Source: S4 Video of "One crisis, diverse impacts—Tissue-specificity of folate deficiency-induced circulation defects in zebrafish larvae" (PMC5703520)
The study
The authors use a transgenic zebrafish line, Tg(hsp:EGFP-γGH), in which heat shock switches on γ-glutamylhydrolase fused to EGFP. The enzyme converts folate to a form that leaves the cell, lowering folate inside cells. They test what this does to the development of blood and heart.

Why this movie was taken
It is part of the basic description of the heart in folate-deficient larvae; S3 Video is the matching control. One living 3-day-old folate-deficient larva, mounted in 3% methyl cellulose, is seen in lateral view with anterior to the right. Embryos were heat-shocked at 9 and 24 h after fertilization (38–39°C, 1 h each). The severity group of this larva is not stated. Single panel, transmitted light, no fluorescent marker or stain shown. The methods give 60 frames per second for heart recordings; about half the frames in this file are duplicates, so the true interval is unsure. No clock or scale bar.

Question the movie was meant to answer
What do the heart and the pericardial chamber around it look like in this larva, and how does the heart pump?

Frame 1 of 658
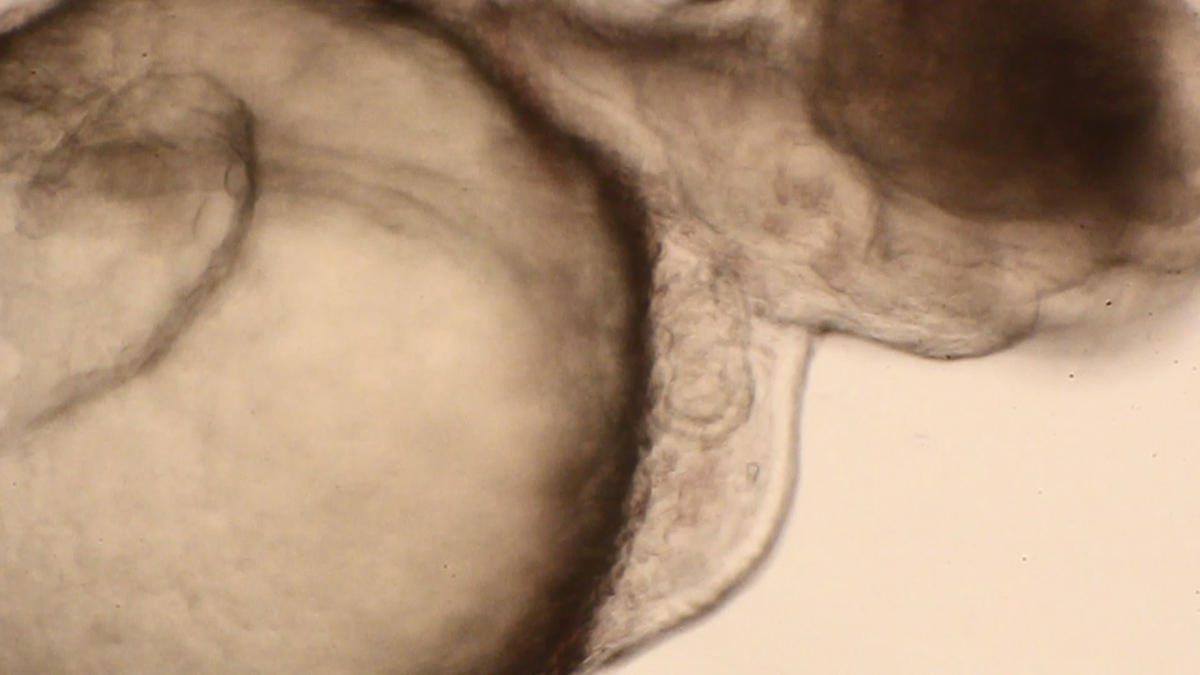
The system is the heart of a 3-day-old zebrafish larva, held in a fluid-filled pericardial chamber between the yolk and the lower jaw. At this age, blood normally crosses the yolk in the common cardinal veins, enters the atrium through the sinus venosus, passes to the thicker-walled ventricle and leaves through the outflow tract toward the gill arches. A thin myocardium around an endocardial lining drives this flow, and looping sets the chambers side by side. Here, induced γ-glutamylhydrolase should have drained folate from cells, limiting the one-carbon units needed for nucleotide synthesis and methylation while blood and heart were forming. The movie asks what heart results and how it pumps.

The pericardial chamber is a narrow strip between a large yolk and the jaw, with a thin wall bulging ventrally. It is not enlarged compared with the matching control movie, where the chamber reaches more than twice as far from the yolk toward the jaw, so I see no evidence of edema. The heart hangs beneath the head close to the yolk as a narrow, elongated structure with a rounded ventral end, where nested contours probably mark wall and lumen. I cannot yet assign it to a chamber. A faint haemoglobin-like tint ventral to it probably marks blood cells near the inflow, but no dense blood column fills the heart. Beating and flow cannot be judged from one frame.

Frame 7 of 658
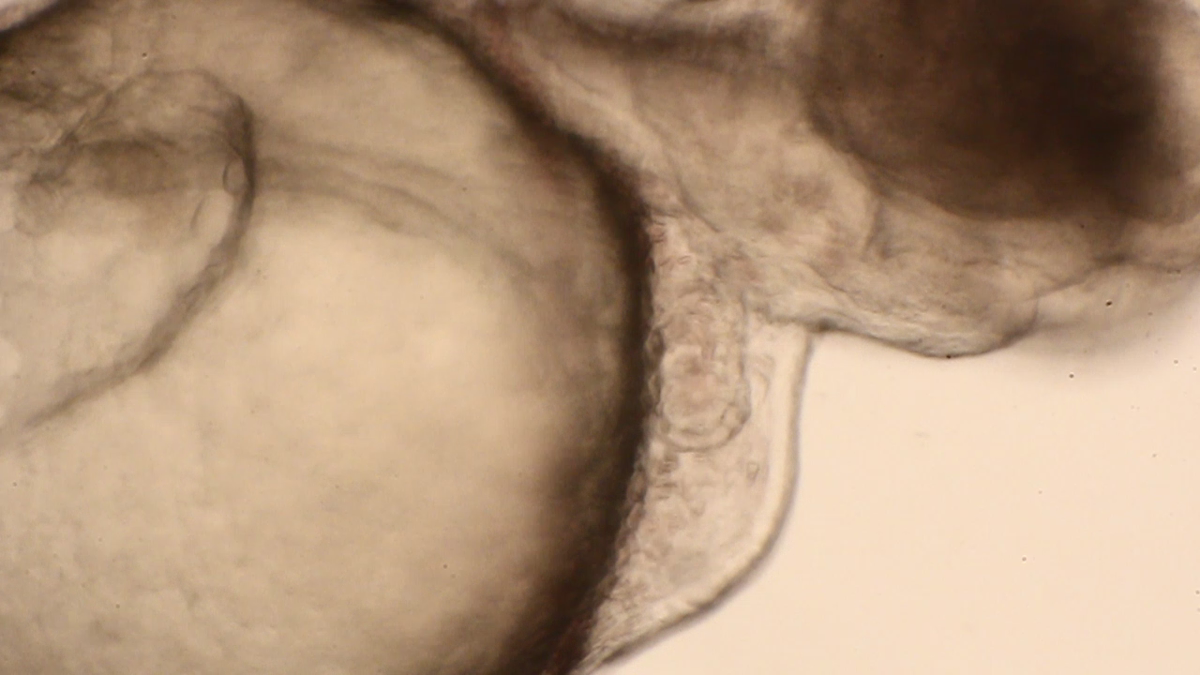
The heart is beating, and this interval catches one chamber filling. The haemoglobin-tinted blood ventral to the rounded chamber first gathers just below its end, mostly beneath the jaw-side half, while the chamber still looks small and its contours crumpled. The tint then appears inside, and by the current frame the lumen is rounder, the end reaches further ventrally, and the ventral pool has faded. Blood has therefore moved dorsally, from an upstream compartment into a relaxing one.

The elongated chamber is probably the ventricle, because its paired contours suggest a thicker wall. The ventral compartment would then be a thin-walled atrium whose contraction pushes blood through an atrioventricular canal, perhaps toward the jaw side of the tip. An inflow tract filling the atrium remains possible, since I cannot resolve the atrial wall or a valve. The blood tint is pale, which suggests few red cells per filling, but a thin light path could also cause this. The pericardial wall barely moves, probably because one chamber empties as the other fills, so the heart's total volume changes little.

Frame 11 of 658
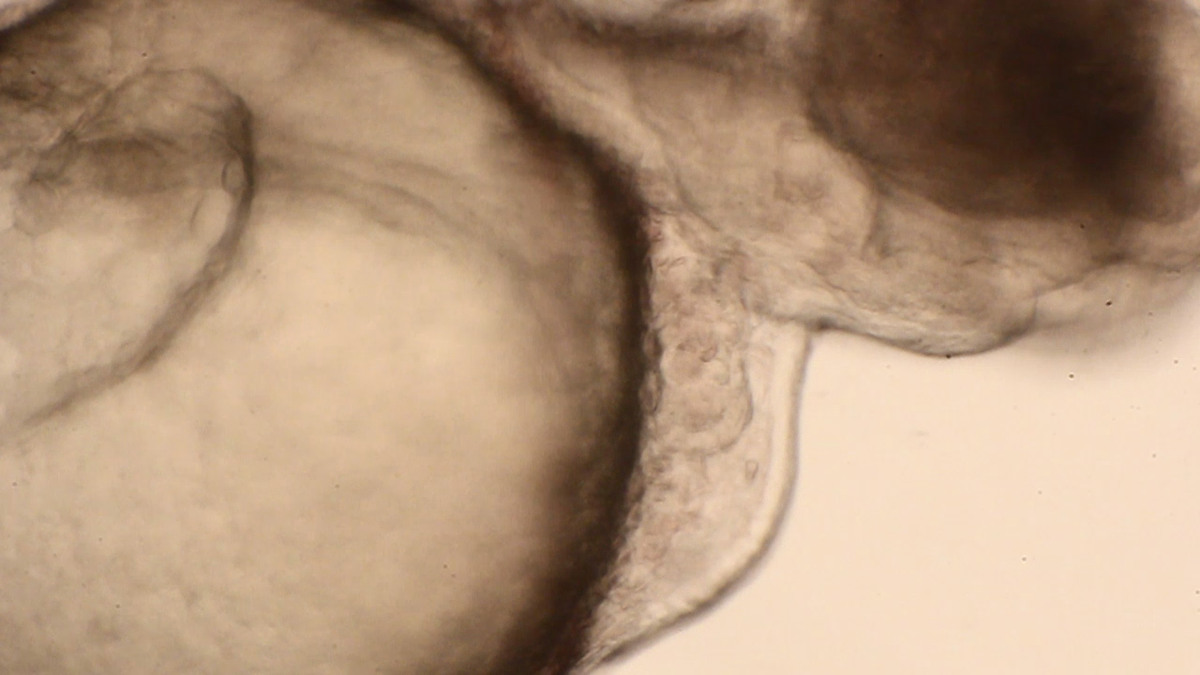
The ventricle, as I read this chamber, is still expanding while its red cells move ahead. Tinted blood shifts from the ventral lumen toward the dorsal half, where curved folds of wall or lining appear, yet the rounded end keeps edging ventrally and the middle of the chamber widens, reaching about its greatest extent by the current frame. The wall has therefore not begun its visible shortening. The red cells are probably carried dorsally by the momentum of filling, with cell-poor plasma entering behind them; early contraction out of this plane is an alternative, and I cannot see blood enter the outflow tract. Some tint remains inside.

Meanwhile, tinted cells reappear beside the yolk in the ventral compartment, which has just lost its pool to the chamber above, so it is probably relaxing and refilling from the veins. This sequence strengthens the atrium-below, ventricle-above reading, with the chambers stacked along the yolk rather than side by side, possibly reflecting stretching, incomplete looping or the way the larva lies. Backflow through the atrioventricular canal could also supply some of the ventral blood, but no valve or reverse stream is resolved.

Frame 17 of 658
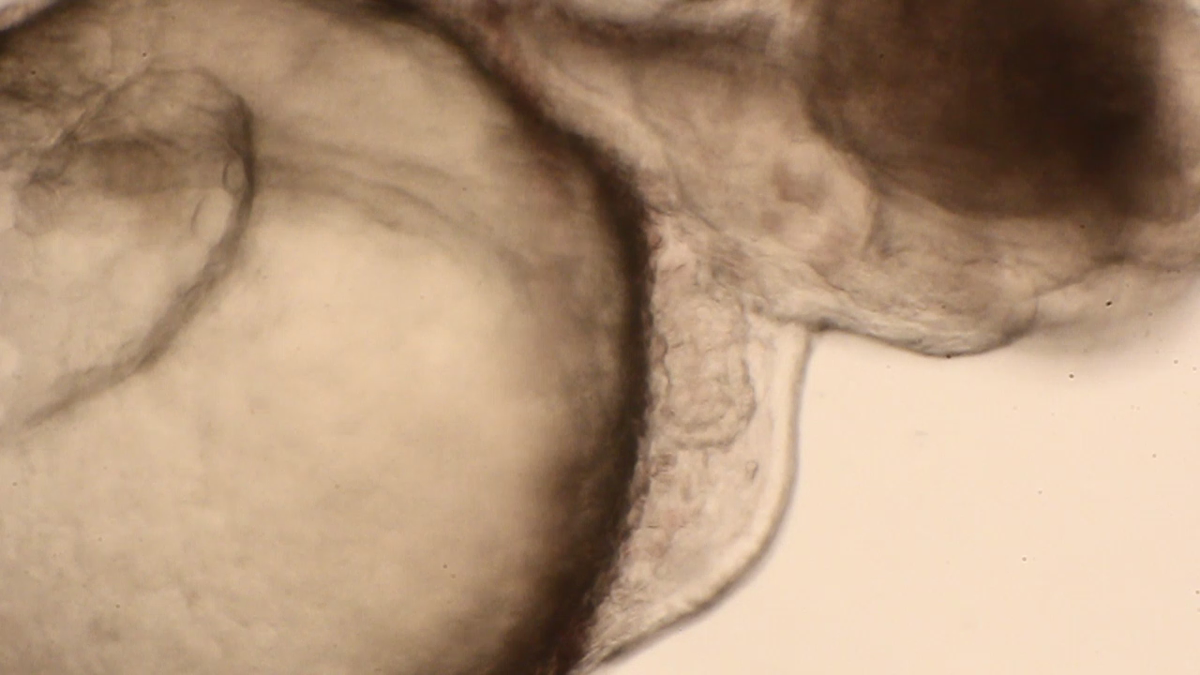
The ventricle now contracts and ejects. Its tinted blood slides dorsally through the lumen, lingers near the base of the presumed outflow tract, then largely disappears from this plane. The middle of the chamber narrows by roughly 15 percent and its wall returns as a thick, cobbled double contour around a paler lumen, as expected when shortening cardiomyocytes thicken the wall. Because the red cells had already moved toward the base before the wall drew in, their loss shows where cells went and does not measure how completely the chamber emptied. Tinted spots in the pharyngeal tissue above the heart also sharpen, possibly as the pulse reaches the arch vessels, but I cannot trace a continuous stream.

The rounded end rises only slightly, so this contraction is mainly inward so far. Toward the end, a small clump of tinted cells gathers at its yolk-side edge while more blood collects further ventrally along the yolk. These cells lie away from the jaw-side half of the tip, where the last filling entered, so they are more easily read as venous blood arriving for the next beat than as cells at the atrioventricular opening; slight regurgitation cannot be excluded.

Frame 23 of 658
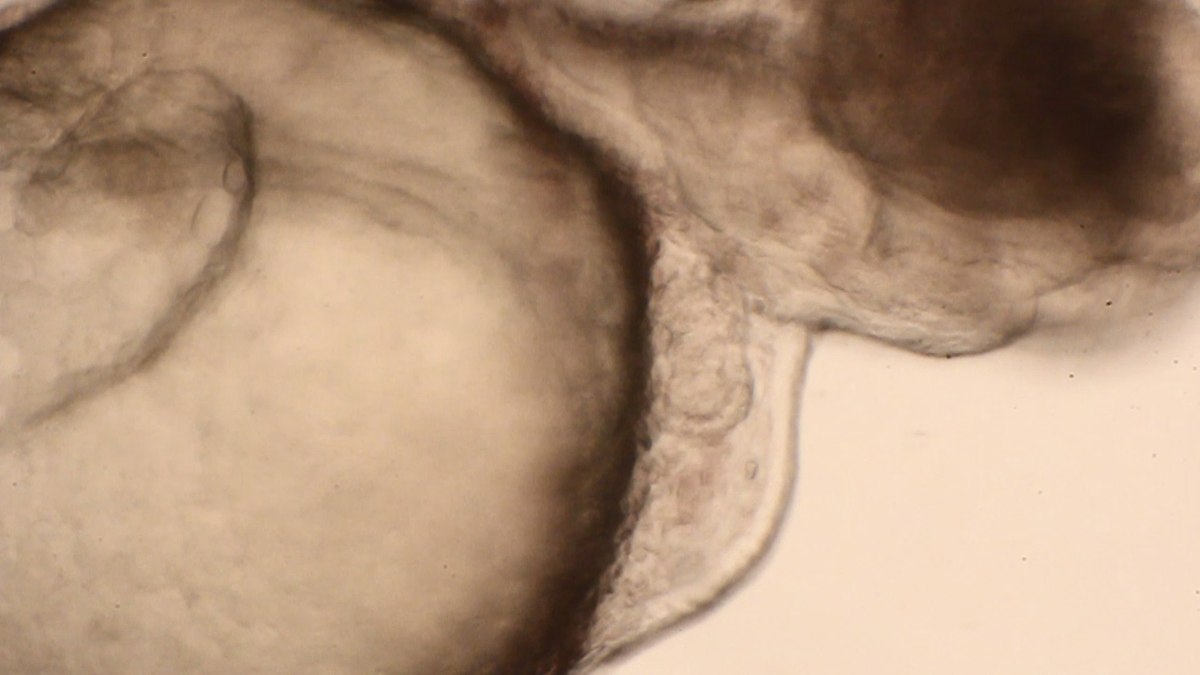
The ventricle stays contracted while the compartment below it loads blood for the next beat. Its rounded end draws a little further dorsally and its thick wall closes into compact rings around a small, pale lumen, so the last of the shortening came after the point I called fully emptied. The tinted cells at its yolk-side edge loosen, and a broader tinted patch then builds up just below the ventricular tip. That patch probably reflects venous return collecting in the atrium, or early atrial contraction bringing cells toward the atrioventricular canal. Its spread without tint reappearing in the ventricle gives little support to regurgitation.

The same ventral pooling preceded the first filling, so the heart seems to be returning to its starting phase after roughly twenty frames; uncertain timing prevents a reliable rate. Above, the strongest pharyngeal tint fades and breaks into smaller spots, as if the ejected pulse is passing through. The small body beside the pericardial wall stays put, so it is probably not a circulating blood cell.

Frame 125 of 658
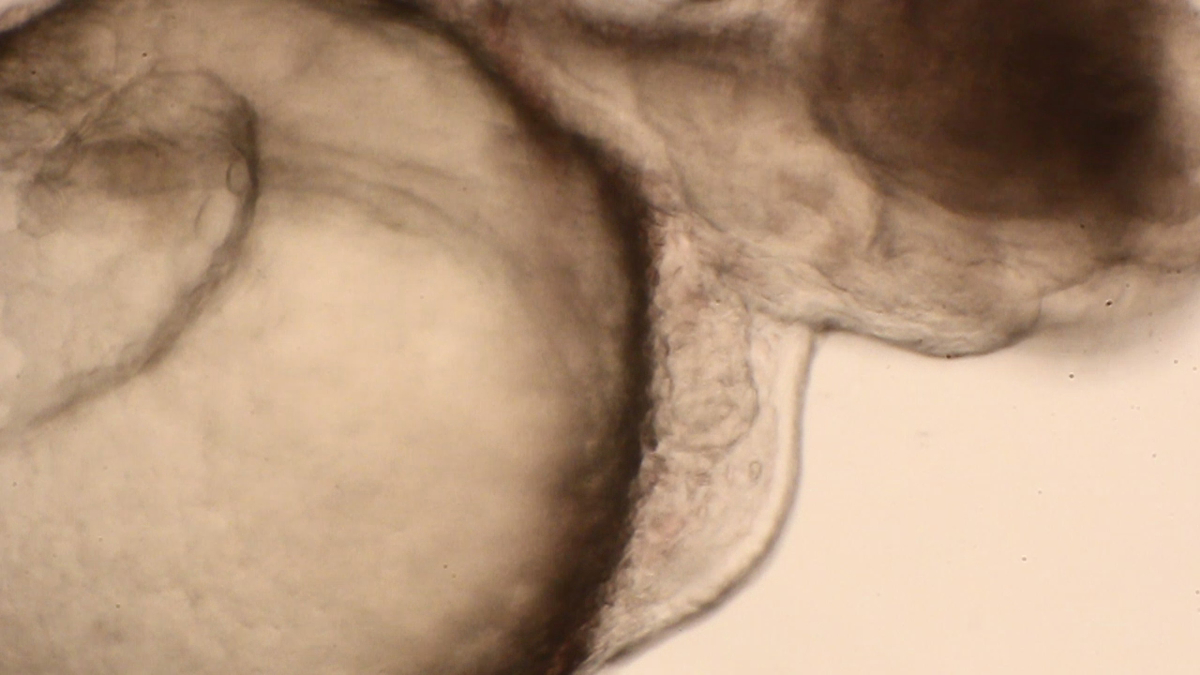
The heart repeats the same beat with a steady rhythm. One complete cycle takes about 22 frames, and the beat caught at frame 23 recurs four cycles later in nearly the same form, so there is no sign here of skipped beats or of the ventricle failing to follow the atrium. The true rate stays uncertain.

The cycle also clarifies the pumping. Tinted blood collects slowly along the yolk margin, gathers into a compact pool beneath the contracted ventricle, then crosses within a few frames into its relaxing lumen, as expected if atrial contraction drives filling. The tint then slides more gradually toward the dorsal base, at first while the ventricle is still lengthening. By the current frame the ventral lumen is pale although the chamber is still long and only starting to contract. The next batch appears first beside the yolk, away from the ventricular tip, favouring venous return over the backflow I raised earlier, though minor leakage could be missed.

The pericardial chamber stays the same narrow strip, so this confined heart still pumps in a coordinated, largely forward way, moving sparse-looking blood.

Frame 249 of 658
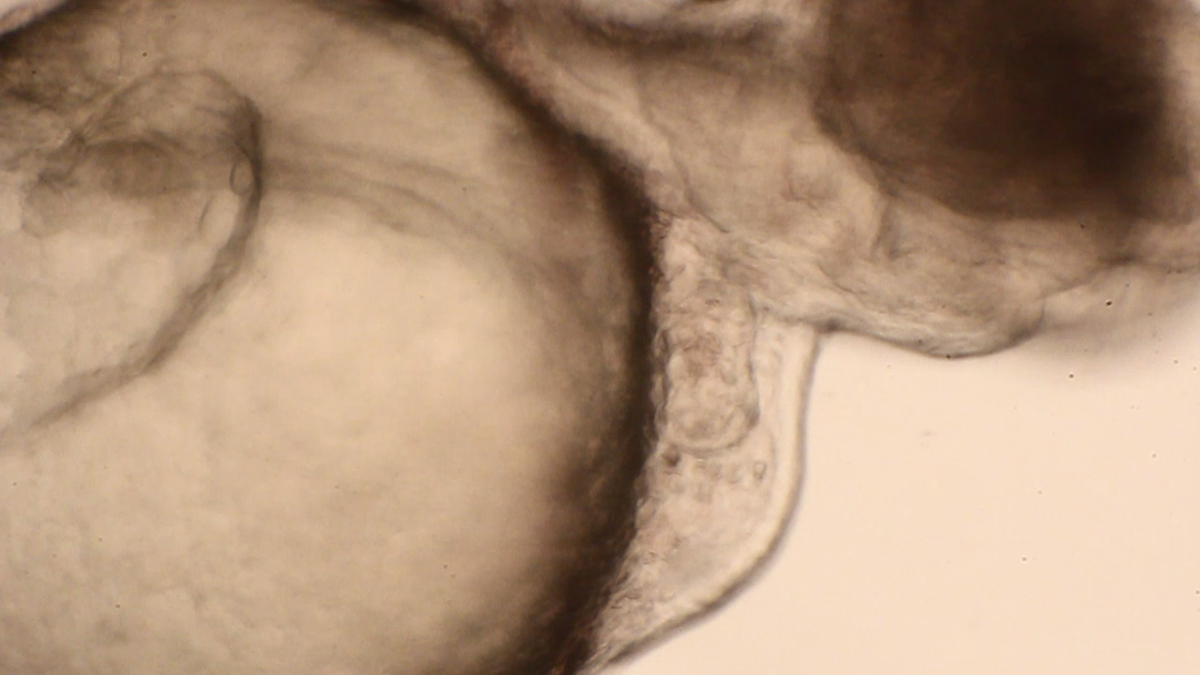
The heart keeps the same beat: the early-contraction state of frame 125 returns at frame 235, five 22-frame cycles later, with the ventricle, the blood collecting beside the yolk and the pericardial chamber little changed. Conduction and contraction therefore look stable, with no sign of progressive failure, although a stable rhythm says nothing about normal output.

In the latest beat, the ventricle clears its tinted blood dorsally and contracts while the next batch waits along the yolk. That batch then moves up beneath the contracted tip and reaches the ventricular lumen within roughly a third of the cycle, probably driven by atrial contraction. By the current frame it lies mainly in the dorsal half, leaving the rounded tip pale while the chamber is still extending.

A dark, compact clump now sits at the tip's yolk-side edge and persists through filling and ejection, so it is not the loose blood that gathered there and dispersed in the first beat. It was wedged between ventricle and yolk early in this interval and lies further from the yolk, just below the tip, by its end. That slow shift suggests trapped or loosely held cells; a pigment cell or attached tissue remains possible.

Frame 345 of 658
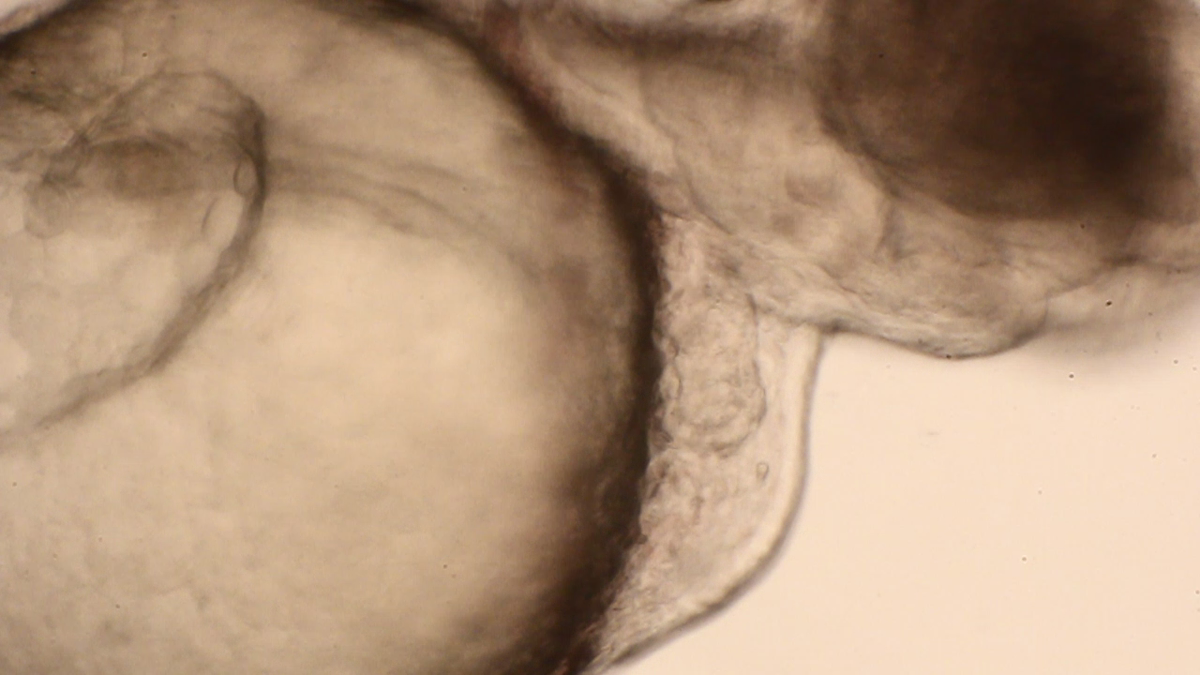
The heart holds its rhythm and filling pattern: the state of frame 249, with tinted blood already in the dorsal half of a ventricle that is still extending, returns at frame 337, four 22-frame cycles later. The pericardial chamber is just as wide, so any change in its fluid is too slow to show over these beats.

In the latest beat, blood gathers beneath the small, contracted ventricle, enters the relaxing lumen within about five frames, and then leaves dorsally over the next ten or so. The current frame catches the ventricle contracting and pale again, with little red-cell tint left in this plane.

The dark clump below the ventricle's yolk-side edge fades over the first few of these beats and is now missing at the matched phase, so attached tissue or a pigment cell is unlikely; temporarily lodged cells since swept away fit better, although a shift out of focus is possible. A small dark spot passes along the ventricle's yolk side during filling, but I cannot identify it as the same cells.

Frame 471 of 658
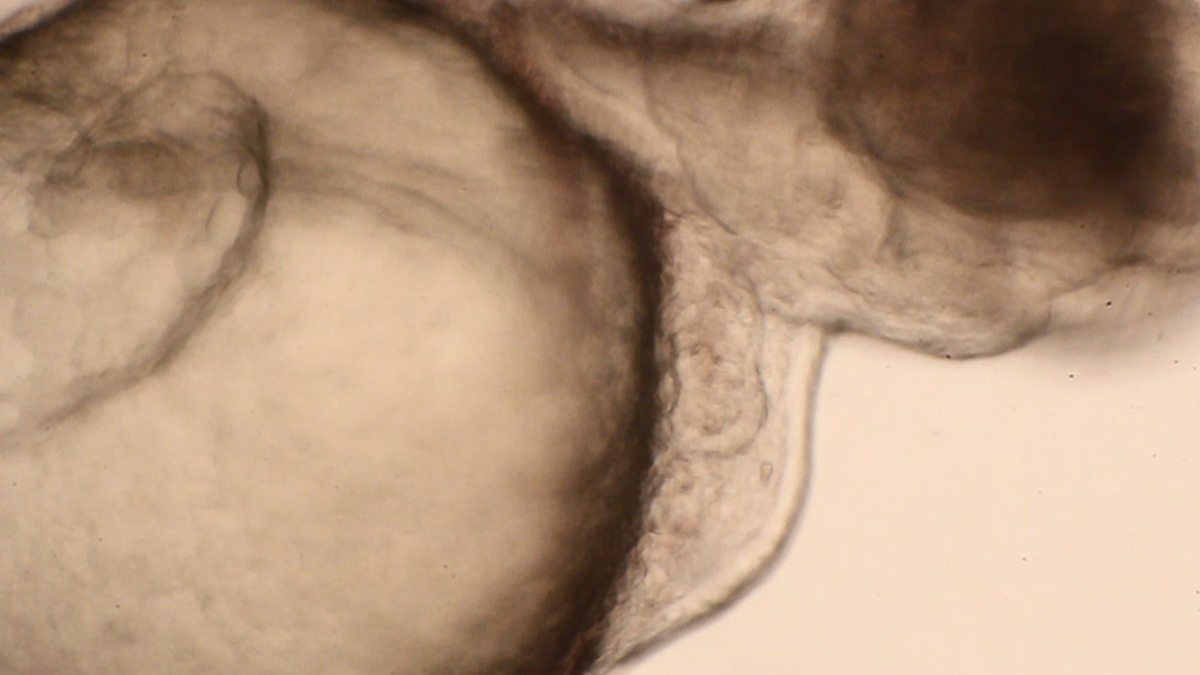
The heart is still in the same steady state: the contracting, pale ventricle of frame 345 returns at frame 455, five 22-frame cycles later, with the next blood already waiting along the yolk and the pericardial chamber unchanged. Conduction and contraction therefore stay stable in this confined heart, though stroke volume cannot be measured here.

In the latest beat, the lower compartment, probably the atrium, fills while the ventricle ejects and stays contracted. Its tinted blood condenses away from the yolk, then presses up under the jaw-side half of the ventricular tip before appearing in the relaxing lumen two frames later. Blood took the same path in the first beat, so the atrioventricular opening may lie near the tip on that side, or the chambers may overlap in depth. By the current frame, the red cells lie mainly in the dorsal half and new tint is gathering ventrally, while the ventricle is only now reaching its full length, so visible shortening has yet to begin. The dark clump has not clearly returned, which still favours transient cells.

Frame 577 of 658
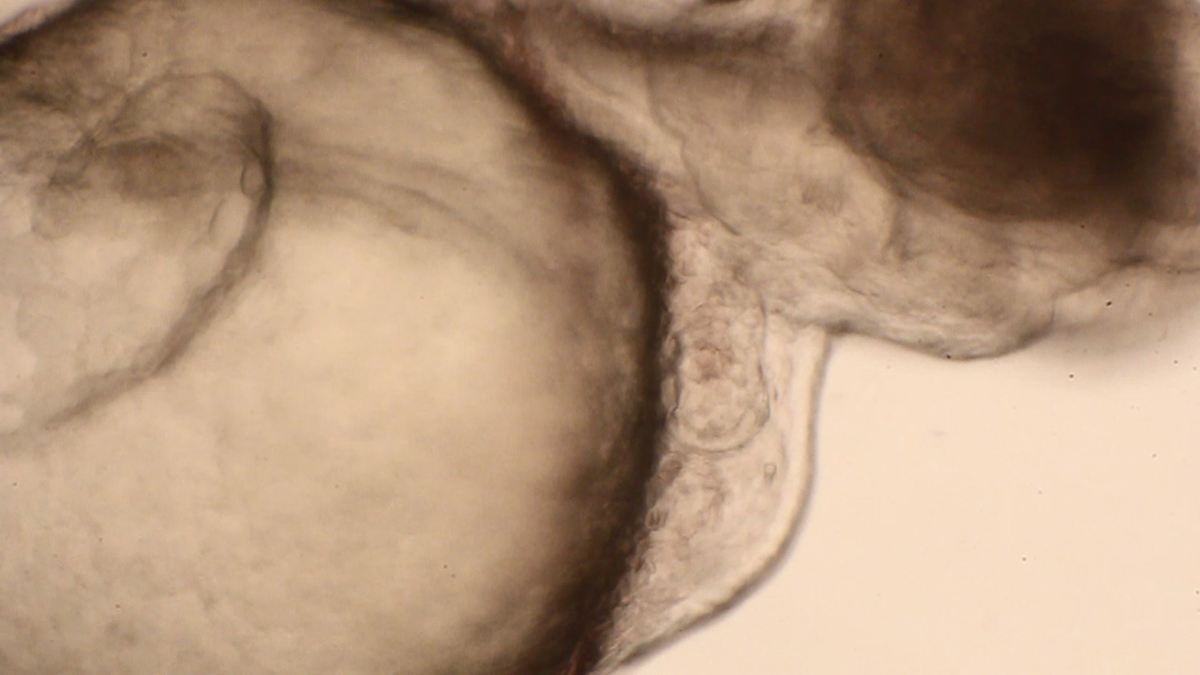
The heart holds its rhythm: the state seen at frame 471 recurs close to frame 558, four 22-frame cycles later, and the pericardial chamber stays just as wide.

In the latest beat, venous blood collects as an oblique streak from the yolk toward the jaw side while the ventricle ejects. It condenses, presumably as the atrium contracts, and rises beneath the jaw-side half of the tip. Tint then enters the ventricle within about three frames, repeating the entry path of earlier beats.

By the current frame the ventricle is rounded and still extending slightly, yet its red cells lie mainly mid-lumen and dorsally, leaving the tip pale. One cycle earlier they were spread more evenly, so cell-poor plasma probably fills the rest, which again means that tint loss is not a measure of emptying. A dark spot again persists below the tip beside the yolk; its identity remains uncertain.

